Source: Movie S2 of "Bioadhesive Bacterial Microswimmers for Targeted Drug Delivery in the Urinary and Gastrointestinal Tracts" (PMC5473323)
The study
The authors couple motile E. coli to 2.2 µm polymer particles as model drug carriers, and test whether type I pili, which have a mannose-binding lectin at the tip, can be used to anchor them to mannose-bearing surfaces and cells.

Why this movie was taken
It is a control step using bacteria alone, without particles. Two strains are compared on HTB-9 cells, a human urinary bladder cancer line: E. coli MG1655 (with pili) and E. coli ECM1 (MG1655 ΔfimA-H, without pili). Per the methods, cells near 90% confluency were incubated with bacteria in RPMI 1640 for 1 h, washed three times with DPBS, and imaged live on a spinning disk confocal microscope. The file opens with a title card; the last frame is labelled MG1655. The strains appear to be shown in separate labelled segments, probably ECM1 first (order not confirmed). The image is greyscale, apparently transmitted light, with no fluorescent marker visible in the frame seen. Scale bar 50 µm; frame interval and real duration are not stated.

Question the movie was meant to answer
How do bacteria with and without pili compare in their number, position and movement on the cells after washing?

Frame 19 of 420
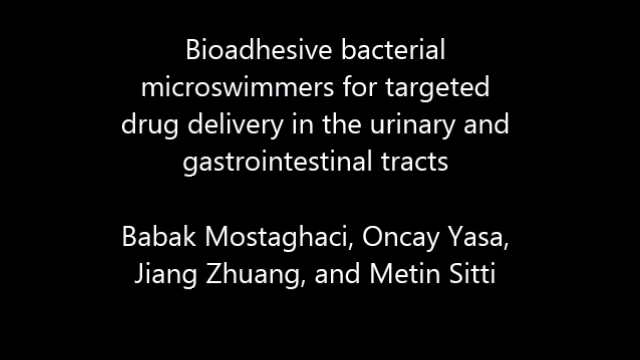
The system pairs human bladder cancer cells (HTB-9) with motile E. coli, and asks what holds a bacterium on a host cell once loose bacteria are rinsed away. MG1655 can build type I pili, helical FimA rods tipped by the lectin FimH. In other work, FimH binds mannose-bearing glycoproteins on bladder cells, such as uroplakin Ia and certain integrins, and grips harder under pulling force, while the rod uncoils to absorb load. That suits a bacterium resisting urine flow, or here three washes. ECM1 lacks fimA-H, so it has neither rod, assembly machinery nor FimH, but should still swim with its flagella.

If pili are the main anchor, MG1655 should remain in larger numbers on the cells, held in place or wobbling about a tether, while ECM1 should be sparse or swimming past. The contrast may not be absolute: pilus expression switches on and off, so some MG1655 cells may be bare, and ECM1 could linger through flagella, other surface adhesins or shelter between cells.

The frame holds only the paper's title and authors, so neither bacteria nor bladder cells can be assessed yet. By the protocol, the hour of contact and the washes precede imaging, so the movie should show retention rather than initial attachment.

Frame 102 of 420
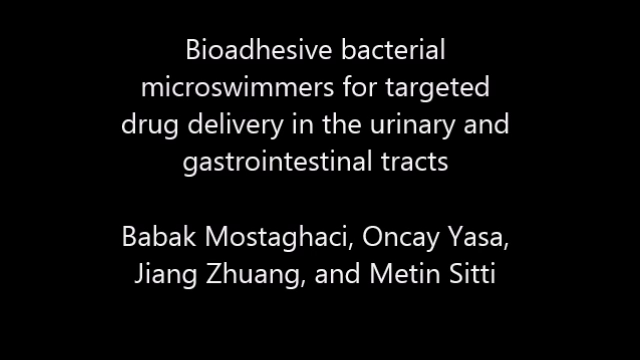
Neither the bacteria nor the bladder cells have come into view yet: the title card runs unchanged through this interval, so it says nothing about how pili affect retention, and the elapsed frames should not be counted as time the bacteria spent on the cells.

When the cells do appear, movement will be as informative as number. A bacterium held by several pili should stay put or jiggle only slightly. One held at a single point could pivot or spin, because its flagellar motors probably keep turning while the tether blocks travel. A free swimmer should cross cell borders along a path of its own. A non-motile, unattached cell would only jitter and drift, so stillness alone will not prove that FimH has bound mannose. The comparison between MG1655 and ECM1 is what can link retention to the fim genes.

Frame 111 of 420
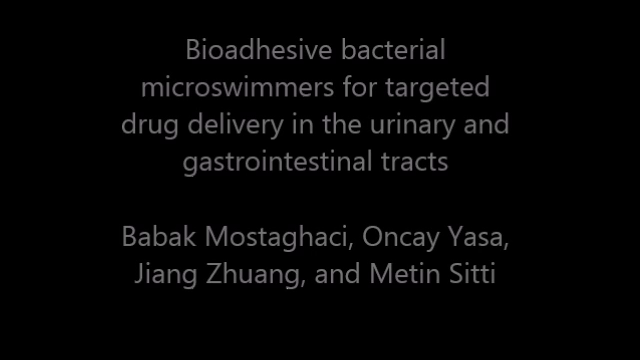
Bacteria and bladder cells are still out of view: only the title card is fading, an editing transition that carries no information about adhesion or motility, so the comparison between MG1655 and ECM1 remains untested.

One point will matter once cells appear. The washes remove bacteria from the medium, but they do not freeze the population that remains. FimH bonds are individually reversible, so a bacterium held by few pili could probably let go during imaging and swim off, while one held by many should stay because the bonds rarely all fail together. A swimmer seen after washing could therefore be a leftover or a recent detachment, and only watching it leave a host cell would tell these apart. E. coli can also divide in warm nutrient medium, so the number present need not equal the number that survived the rinse.

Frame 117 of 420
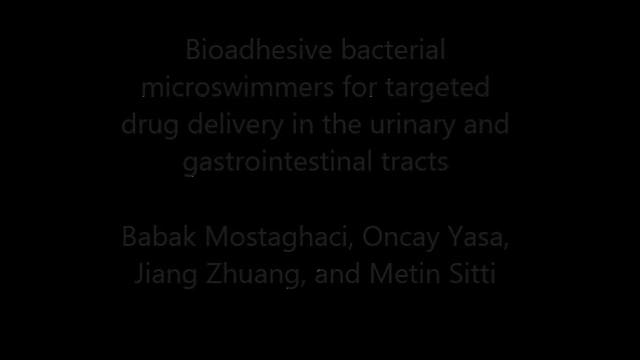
The bacteria and bladder cells are still hidden while the title card fades almost to black, so this interval shows nothing about adhesion or motility.

The host cell matters too once it appears. HTB-9 is a tumour line (also called 5637), so it probably carries little of the uroplakin plaque that covers mature bladder lining, and mannose-bearing integrins may be the more relevant FimH receptors here. In other work on these cells, FimH binding to integrins triggers actin rearrangement, and the membrane can wrap around the bacterium and take it in. An hour of contact allows time for some uptake, and an engulfed bacterium would survive washing and sit still without depending on its pili bonds any longer. Transmitted light alone may not separate such a bacterium from one held on the surface, so a motionless MG1655 cell could be either.

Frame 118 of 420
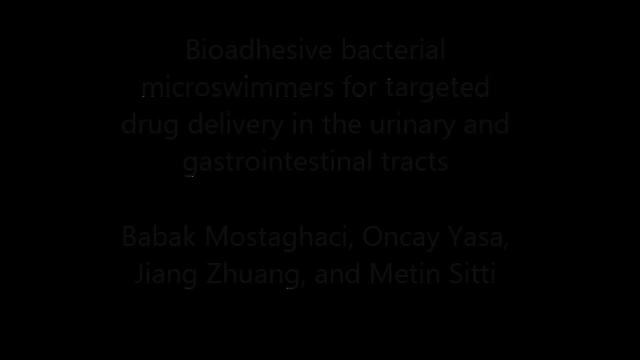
The bacteria and bladder cells are still out of view. Only the last of the title card fades over this single frame, so the interval says nothing about retention or swimming in either strain.

One limit on the coming comparison is worth setting now. Because ECM1 lacks the whole fimA-H stretch, a difference between the strains would point to the type I pilus as a complete organelle, rod and tip together, and not to FimH's grip on mannose alone. Separating the two would take something like free mannose to block the FimH pocket, or a strain that builds rods without a working FimH. Losing the pili could also change how closely a bacterium approaches the host membrane, or how freely it swims there, so fewer retained ECM1 cells could partly reflect fewer lasting contacts as well as weaker bonds.

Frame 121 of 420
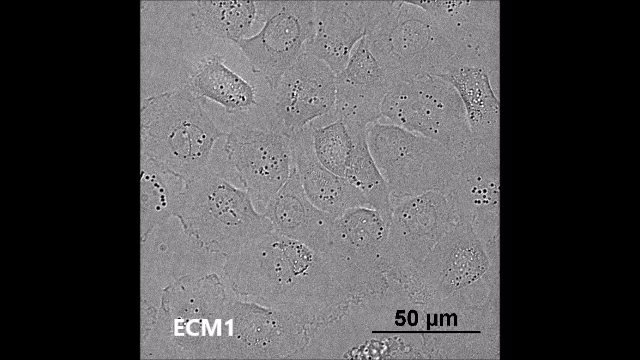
ECM1, the pilus-less strain, comes first, and its HTB-9 host layer is now in view: mostly flat, well-spread cells meeting along thin, ruffled edges, so the layer largely withstood the hour with bacteria and the washes. One cell has pulled in, leaving a spiky fringe that is probably retraction fibres. Another at the bottom edge is coarse and granular, possibly dying.

Most of the dark bodies should not be counted as bacteria. They are round, about 1–2 µm across, and ring the nuclei, as expected for the host's own refractile lipid droplets or lysosomes, although an E. coli seen end-on would look similar. The better candidates are a few short rods 2–3 µm long, such as one near the margin of a lower-left cell. There is no obvious dense coat of bacteria, which fits weak retention without pili. A single frame cannot show whether these rods swim, jiggle or are host organelles.

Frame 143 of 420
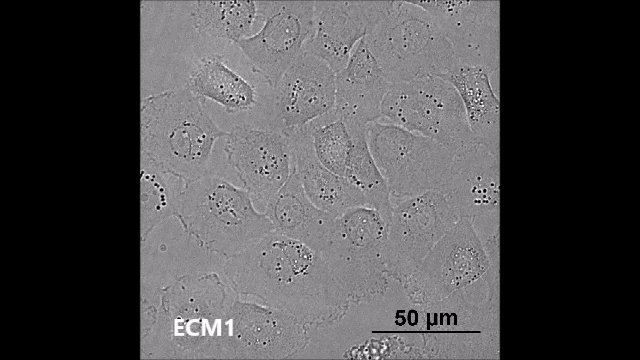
One loose ECM1 bacterium is probably drifting over the bladder cells. A faint, blurred body about the size of E. coli hovers beside a lone granule in the thin outer cytoplasm above the ragged margin at lower right, and shifts roughly 3 µm toward that margin. Its blur suggests it lies above the plane of sharpest focus, and the movement is too small to tell swimming from Brownian wandering: a loose cell of this size would wander about a micrometre in a second by Brownian motion alone.

Nothing else moves that way. The dark bodies around the nuclei, including the tight cluster in a cell at the right edge, keep the same arrangement, which strengthens their reading as lipid droplets or lysosomes caged in crowded cytoplasm, although firmly stuck or engulfed bacteria would also stay still. One visitor among some twenty host cells fits few pilus-less bacteria surviving the washes.

The rod I proposed near the lower-left cell's margin stays in line with the ruffled border and is more likely a membrane fold. The HTB-9 cells also hold their shapes and contacts, so the interval is probably short compared with cell spreading or retraction.

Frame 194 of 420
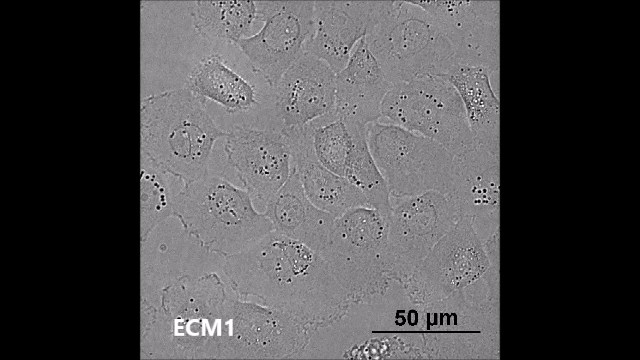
An ECM1 bacterium now comes down to the bladder cell layer and pauses there. The loose body seen earlier sharpens into a short rod about 2–2.5 µm long, travels some 11 µm to the ragged cell margin at lower right, doubles back about 7 µm along it, and then stays within a few micrometres for the rest of the interval, changing angle. Its contrast reverses as it stops, as expected for a small body crossing the focal plane toward the cells. Without pili it may be touching the membrane through flagella or other surface structures, or simply caught in the folds of that margin; a pause does not show adhesion.

No second ECM1 bacterium was recognised crossing the layer, so the pilus-less population left after the washes is small. This focus can reveal a bacterium near the cells, which makes many missed ones less likely.

The HTB-9 cells are still. Their borders, the spiky fringe of the pulled-in cell and the granules around the nuclei keep their arrangement. In other cultured cells, lysosomes often make micrometre-scale runs along microtubules within seconds, whereas lipid droplets mostly jiggle in place, so the granules lean toward lipid droplets unless the clip covers only a few seconds. A firmly stuck bacterium seen end-on cannot be excluded among the isolated dark spots.

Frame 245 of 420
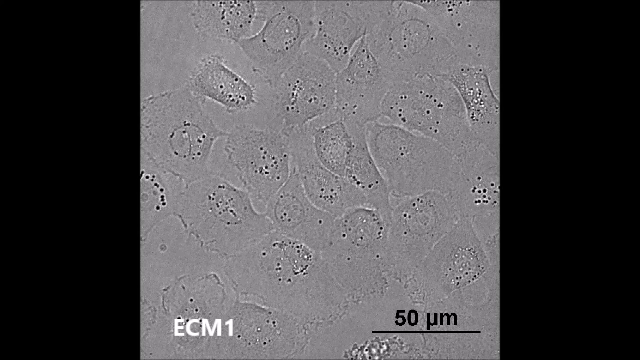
The ECM1 bacterium that had paused at the ragged margin now leaves. It loses its dark, settled look soon after the interval begins, then reappears as a bright short rod pointing roughly along its path and covers about 15 µm in an almost straight line over the smooth area beyond the margin, until the scale label hides it. Moving straight and lengthwise suits flagellar swimming better than Brownian wandering, which would meander. A stop of a few tens of frames followed by escape is what weak, non-specific contact would allow, and it shows that lacking pili does not keep a bacterium from reaching the host surface, only, perhaps, from staying.

That agrees with other work on this same cell line, where a fimH-negative strain served as the non-binding control and free mannose abolished adhesion of type 1-piliated E. coli (PMC2323111). MG1655's other surface structures, including flagella, should remain in ECM1, so they seem insufficient to hold many bacteria here through three rinses.

No other bacterium is distinct. The granules ringing the nuclei, the isolated spots and the cell borders hold their positions.

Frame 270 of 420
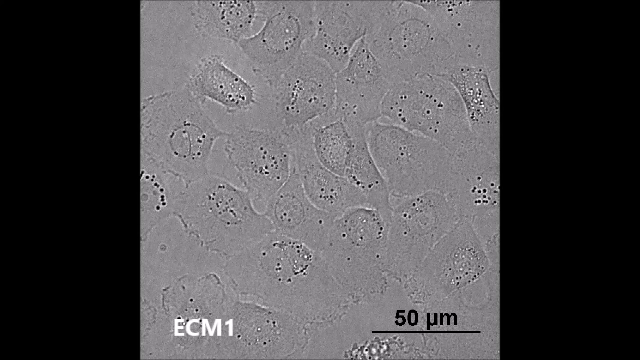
The ECM1-exposed layer did not visibly change: no bacterium swims over the HTB-9 cells, pivots, lands or leaves, the one that paused and left earlier does not come back into view, and the host borders and granules keep their arrangement. This again fits few pilus-less bacteria surviving the washes.

One body deserves caution. In the cell left of centre, a short dark dash about 3 µm long lies among the round granules over or beside the nucleus, close to the size of an E. coli lying flat. It holds both its place and its angle. A bacterium on a single tether with working flagella would be expected to swing, so this is probably two or three touching lipid droplets, or a fold in the nuclear envelope. A bacterium bound along its length, or already engulfed, cannot be ruled out without a bacterial label. Even if it were one, a lone rod among some twenty host cells would still mean sparse retention.

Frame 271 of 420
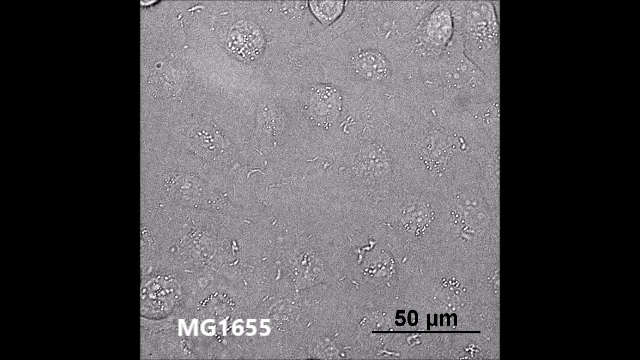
MG1655, the strain with type I pili, has stayed on its bladder cell layer after the washes. This is a separate sample, so the change is a comparison between strains and not something that happened to the ECM1 layer. Dozens of rods about 3 µm long, the size of E. coli, lie over the thin outer cytoplasm and near the nuclei at many angles, where the ECM1 field showed one clear bacterium that came and went. That is what FimH-tipped pili holding mannose-bearing host glycoproteins would produce.

Some rods sit in small groups, such as the branched one beside a nucleus right of centre. They may have stuck to each other, divided after landing, or gathered on receptor-rich patches. The rounder granules ringing nuclei occur in both layers, supporting their reading as host lipid droplets.

The granules' reversed contrast shows a different focal height, so some ECM1 bacteria could have been missed. One frame cannot show whether these rods are anchored, pivoting or swimming.

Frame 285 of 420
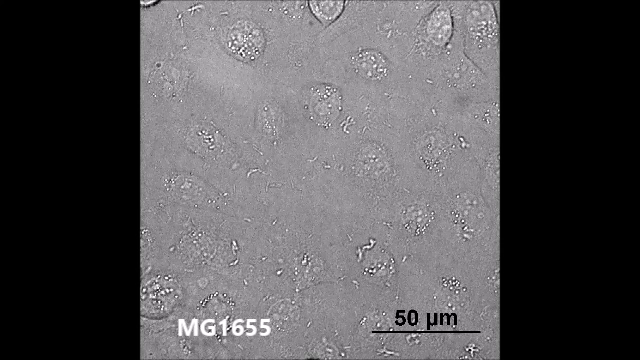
Most MG1655 bacteria are now seen to be held in place, while a minority reorient. The bent chain left of centre, most of the branched group beside the lower-right nucleus and many single rods keep both place and angle on the bladder cells. A body held at one point would be free to turn, so these probably have several pili engaged along their length, though bacteria already engulfed would look the same.

Others are more loosely held. A rod left of the lower-central nucleus lies flat, turns, then shortens to a compact spot at nearly the same site, as if tipping up on one end. In the short central row, beside the central nucleus, a bright rod turns from steeply tilted to nearly level and its right-hand neighbour changes angle too. A small body just beyond the branched group flickers between spot and short rod within about 2 µm. All fit one-ended or no attachment, and flagellar thrust and Brownian rocking cannot be told apart here.

No bacterium clearly crosses the layer in this short interval. The host cells and their granules hold still.

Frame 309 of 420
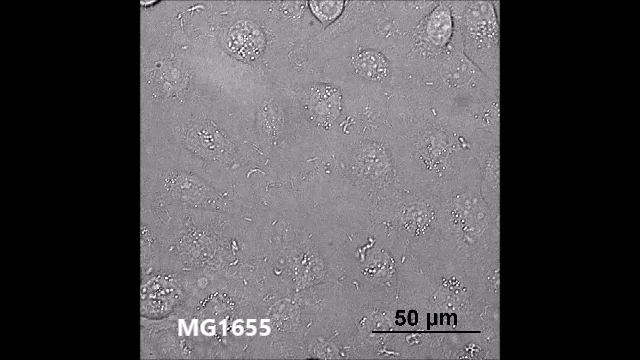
Some of the MG1655 bacteria that stayed on the bladder cells are held loosely enough to turn, and a few to creep. The bacterium left of the lower-central nucleus, seen earlier as a compact spot, lengthens again in a new direction and then looks curved, all at one site. This repeated reorienting strengthens the reading of a one-ended hold. A FimH-tipped pilus near one pole would allow such pivoting, powered by flagella or by Brownian rocking.

In the central row, the bright rod tips up into a spot and slides about 2 µm, which uncovers a second, smaller bacterium that had lain against it. The two dots now side by side are therefore neighbours coming apart, not one dividing pair. The small body beyond the branched group also strays, wandering some 7 µm to a nearby rod without a steady heading, so it is probably not anchored there at all.

Engulfment is less likely for these mobile ones, since wrapped membrane should restrict them. Most other rods, including the bent chain and the cluster at lower left, stay fixed, while a loose arm of the branched group shifts slightly.

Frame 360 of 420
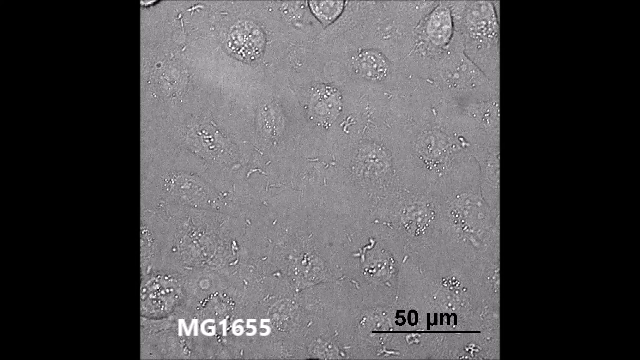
MG1655 bacteria now show the full range from anchored to free. A loose one visits the branched group: the small body that had been wandering nearby touches the group's upper end, lies there as a short rod for about a dozen frames, then moves off about 7 µm. Another enters from above the focal plane below the cell at the upper edge and travels about 12 µm, sharpening as it approaches the layer. These are bacteria that binding has not captured, either leftovers from the washes or recent detachments.

In the central row, the bright rod lies flat again and creeps about 5 µm away from the row while changing angle, and the right-hand rod moves about as far along it. Slow sliding close to the membrane could reflect pilus bonds breaking and re-forming, or Brownian drift near the surface.

Others loosen without leaving. Beside the left-hand nucleus, one keeps its tilted rod shape through the first half, then shortens to a spot and stays that way; one pole has probably lost its contacts while the other holds. A rod above and right of that nucleus tips briefly into a spot and then lies at a new angle, and the bacterium left of the lower-central nucleus keeps reorienting around one site. The bent chain stays fixed. Steady angles can thus be temporary.

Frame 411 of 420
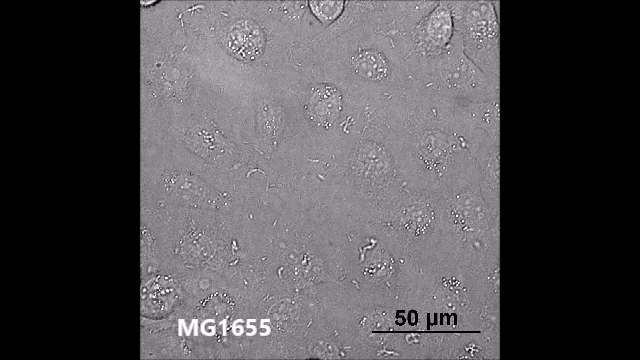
Two MG1655 bacteria travel freely across the bladder cell layer. One, a rod about 3.5 µm long aligned with its path for much of it, runs some 23 µm below the cell at the upper edge and leaves the field. The other, which had left the branched group, covers about 21 µm in a nearly straight line past the nucleus above it. They head in different directions at once, which argues against a common flow, and their straightness favours flagellar swimming over Brownian wandering. Having pili therefore does not commit every bacterium to the surface: phase variation may leave some bare, or their bonds may have let go.

Among the held ones, tipping proves reversible. The one beside the left-hand nucleus that had shortened to a spot lies down as a rod again, and the rod above and right of that nucleus briefly becomes a spot, then lengthens. Just right of the branched group's nucleus, a flat rod tips up early and stays a spot. Probably one pole holds while contacts along the body break and re-form.

A blurred rod, first seen as the branched group's loose lower-left arm, appears to creep round the outside of the group. The right-hand rod of the central row moves along the row and down toward the bright rod that had left it earlier, so two separate bacteria changed place. The bent chain stays fixed.

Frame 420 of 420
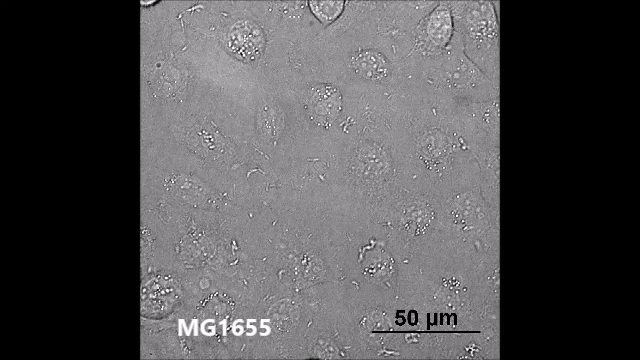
MG1655 bacteria in every state share the layer as the movie ends. The swimmer that had left the branched group continues on its course for about 6 µm, still close to the cells but not caught by them. A blurred rod extends beyond the far end of the branched group, probably the one that had been creeping round it, so that group seems to hold some members firmly and others hardly at all.

Below the elongated nucleus left of centre, two rods lie near each other. The lower one lies level for several frames, then swings into line with its partner, while the upper one hardly moves. A gap separates them, so this looks like a bacterium pivoting on its own tether and not a hinge between joined sisters. The bacterium right of the branched group's nucleus, previously a spot, lies flat again, so its upright posture was temporary too. In the central row, the small bacterium that stayed behind tilts through several angles, and the one that left comes to lie against the bright rod below.

The bent chain and host granules stay put. Pili thus probably anchor most MG1655 by compliant tethers while leaving a few free. Compared with the sparse ECM1 layer, this supports pilus-dependent retention, although focus differed and mannose dependence was not tested here.

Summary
After a title card (frames 1–120), the movie compares two HTB-9 layers after an hour with bacteria and three washes. In other work on this cell line, mannose blocks adhesion of type 1-piliated E. coli (PMC2323111), so FimH-tipped pili should let a bacterium resist rinsing. On the ECM1 layer (frames 121–270), one bacterium could be told apart from the host: it drifted in, paused at a ragged cell margin (about frames 155–195), then left in a nearly straight 15 µm run (frames 200–214). The round bodies around the nuclei stayed fixed, as lipid droplets probably would. On the MG1655 layer (frames 271–420), dozens of rods the size of E. coli lay on the cells, singly and in small groups. Many kept their positions, including a bent chain. Others, at roughly twenty sites, turned or switched between lying flat and standing on end, and a few crept several micrometres. Two moved freely across the layer, one leaving the field after about 37 µm (frames 340–408), the other touching a branched group and then travelling about 32 µm (frames 344–420). The host cells barely changed. Real durations are unknown, so no rates can be given.

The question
The movie answers partly. Number: MG1655 is clearly more abundant (dozens in frames 271–420) than ECM1 (one certain, in transit). Position: MG1655 bacteria lie over the thin outer cytoplasm and beside nuclei, some in clusters; the ECM1 bacterium stayed only briefly, at a cell margin. Movement: most MG1655 bacteria stay fixed or reorient locally, a few creep, and two travel freely; the single ECM1 bacterium paused and left. This supports pilus-dependent retention, with some piliated-strain bacteria unattached. However, each strain has one field, the two were focused at different heights, there is no bacterial label, and mannose was not blocked, so FimH's role here is inferred.

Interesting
1. Bacteria tip up and lie down again without leaving (frames 309–420). This could mean polar anchoring with body contacts that re-form. I am fairly sure of the posture changes, less of the cause. Fast imaging of labelled bacteria, with non-motile (ΔmotA) and free-mannose controls, would separate flagellar push from thermal rocking.

2. Contact does not always become attachment, with or without pili: an ECM1 bacterium pauses and leaves (frames 155–214), and an MG1655 bacterium touches the branched group for about a dozen frames (329–341) and moves off. The visits are clear; whether the MG1655 visitor lacked pili, through phase variation, or simply failed to bind is a guess. A fimA reporter with timed tracking of many visits in both strains would tell.

3. Fixed and mobile bacteria share one layer, even one group: the bent chain stays put while nearby rods pivot or creep, and a loose rod appears to work its way round the branched group (frames 362–420). Fixed ones may hold by more pili, be stuck to sisters, or be engulfed. The difference is fairly sure; the explanation is a guess. Inside/outside antibody staining, and mixing two differently labelled MG1655 populations, would test uptake and clonal origin.

